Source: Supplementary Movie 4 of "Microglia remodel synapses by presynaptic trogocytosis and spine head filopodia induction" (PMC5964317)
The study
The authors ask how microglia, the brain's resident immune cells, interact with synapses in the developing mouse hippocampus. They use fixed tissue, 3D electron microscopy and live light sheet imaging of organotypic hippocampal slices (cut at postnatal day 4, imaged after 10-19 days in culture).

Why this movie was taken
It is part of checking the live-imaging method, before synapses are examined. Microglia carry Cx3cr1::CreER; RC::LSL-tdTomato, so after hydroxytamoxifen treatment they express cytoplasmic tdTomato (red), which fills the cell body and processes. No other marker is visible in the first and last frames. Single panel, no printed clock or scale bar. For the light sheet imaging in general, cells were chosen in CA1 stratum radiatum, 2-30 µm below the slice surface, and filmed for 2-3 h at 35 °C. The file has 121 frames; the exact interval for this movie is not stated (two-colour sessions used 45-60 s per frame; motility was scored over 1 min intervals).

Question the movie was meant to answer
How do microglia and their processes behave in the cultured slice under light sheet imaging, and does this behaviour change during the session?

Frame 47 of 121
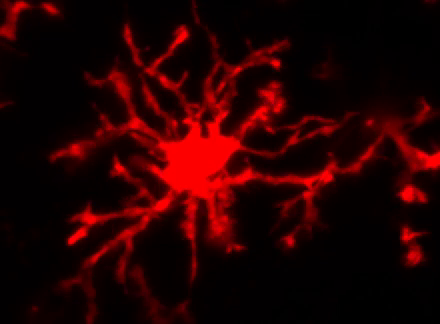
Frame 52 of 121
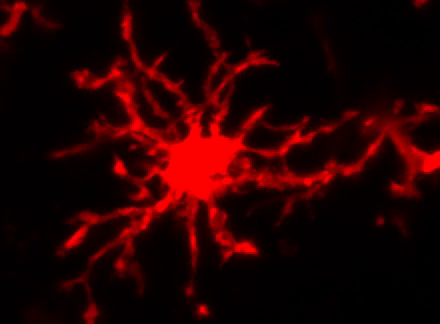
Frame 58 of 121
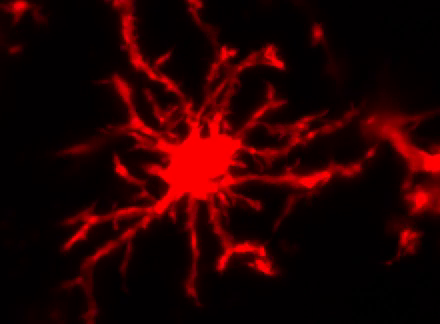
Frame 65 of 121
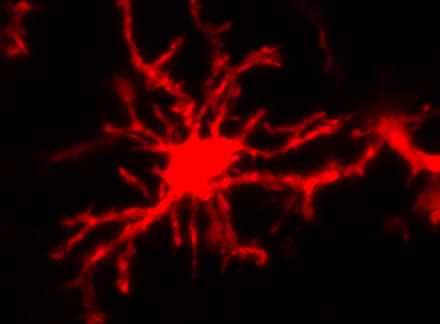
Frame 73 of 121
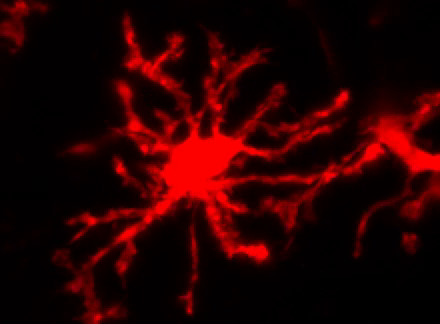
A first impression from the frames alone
The neighbour's slender bent arm is replaced in place by a thick, soma-like body. Seen: a bright knot lies at the field edge early on, with a thin bent arm running from it toward the central cell. Haze gathers at the bend around 42-58. The arm widens through 62-86 and is a thick, saturated body by 88-93. From about 97 its upper end looks dimmer and the lower part stays bright, so the change is not a simple monotonic brightening. Inference: the body may rise through the imaged depth, the arm may swell, or the soma may move into its own leading process. The last option is not excluded, because the bright knot that could be the soma was already at the far end of the arm. Established: microglial somata are usually nearly stationary over such times, so true translocation would be notable.

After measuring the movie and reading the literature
Neighbour cell's thin arm becomes a thick body
In one edge-clipped microglial cell, a thin arm is replaced by a thick cell-body-like shape, most likely because that part of the cell comes into the imaged depth, but the flat movie cannot show whether the view shifted or the cell moved.

The test that would settle this, the depth position of the neighbour in the original stacks, cannot be run on a flat movie. Everything below concerns one cell of one, cut by the field edge.

The first reader saw the neighbour's thin bent arm become a thick, soma-like body. That is in the pixels. The bright area at the bend is 87-468 px in frames 43-54, 1135 px at frame 60 and 2268 px at frame 90, then holds near 2000 px. Arm width goes from about 10 to 33-38 px. Lateral drift is under 1 px and the central cell dims slightly, so drift or gain does not explain it. The late dimming of the upper end is also real.

The most attractive reading, a soma at the edge knot sliding into its own arm, fares badly. The knot is absent in frames 1-7 and later flickers several-fold. Thickening starts at the bend around frames 58-60, reaches the upper arm at 62-67 and the outer arm at 68-83, the wrong direction. The last 12 px or so at the edge were already wide, so the test is blind there.

The best-supported reading is that a tilted, soma-sized part of the cell enters the imaged depth. Haze gathers at the bend before a sharp body appears, and the body's left edge then stays in place. Stacks shown in the paper are about 16 µm deep, so a neighbour's soma can lie outside.

Whether the view shifted or the cell moved is open, and several measurements count against a shift. A streak at upper right appears by frames 41-60 but is then flat while the body keeps growing; other structures do not step with the body at frame 59, and at 81 only the streak does. Fast fluctuations are not shared. Of four usable static spots, two keep their contrast and two lose about half. For a shift are the early appearance of the streak and the fading left process. Swelling of the arm also survives, since part of the growth is gradual.

The paper uses this movie for extension and retraction counts and speeds (Supplementary Fig. 3); I found nothing on the neighbour. Normal microglia keep their somata nearly still over hours, and translocation along processes is described in prion disease (PMC12782555). None of four other movies can test repetition. I file it as probably a depth-of-view effect, not proven, and of low interest.

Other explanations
1. Soma at the edge knot moves into its arm toward the bend: about 0.05. Against: 60%-of-final width is reached at 58-60 at the bend (one outlier, 48), 62-67 on the upper arm, 68-83 further out; knot absent in frames 1-7; no bulge seen travelling from edge to bend. Not against: the last 12 px or so at the edge were already 20-30 px wide from early frames (onsets 41-68), so the test is insensitive there, and the field cuts off whatever lies beyond.
2. Soma arrives from depth at the bend and then moves along the arm toward the edge: about 0.12, counted separately from the 0.62. For: bend-to-edge order; late centroid shift of 4-6 px. Against: left edge moves only a few pixels; a tilted body gives the same order.
3. Local swelling of the arm, or processes withdrawn into it: about 0.18. For: body and arm share one axis; growth is partly gradual (819 px at frame 58; 14th-ranked step at 59). Against: prior haze at the bend; soma-sized gain.
4. Lateral drift, gain, bleaching, repeated frames: about 0.01. Clipping does exaggerate thickness. The remaining 0.02 is unassigned.

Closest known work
Nearest opened: PMC12782555 (passages). Acute slices: normal adult microglia keep limited somatic mobility over hours, while in prion disease somata translocate along some of their processes. Same as the translocation reading; differs in disease, age and XY tracking. Left as new: at most one undiseased cultured-slice cell, with no proof of movement.
PMC13365027 (opened, passages): minimal somatic displacement in young adult slices over 3 h; a mobile subset in aged mice.
PMC3398896 (opened, passages): organotypic hippocampal slices; migration after NMDA, no change of distribution over 7 days in controls.
PMC4916329 and PMC8608893: not opened, abstracts only.

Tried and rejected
Shared step test: went mostly against a view shift at frame 59 and was mixed at 81. Shared fast-fluctuation test: no shared signal, but no known depth jitter was available as a positive control. Static spots: mixed; two keep contrast, two lose about half, and the one nearest the neighbour is unusable. My first description of the frame 59-60 change as a single-step jump was too strong: 819 px at frame 58 and rank 14 of 110. First left-process box misplaced, redrawn in a check. Gradient sharpness saturated. Two late searches gave no closer paper.

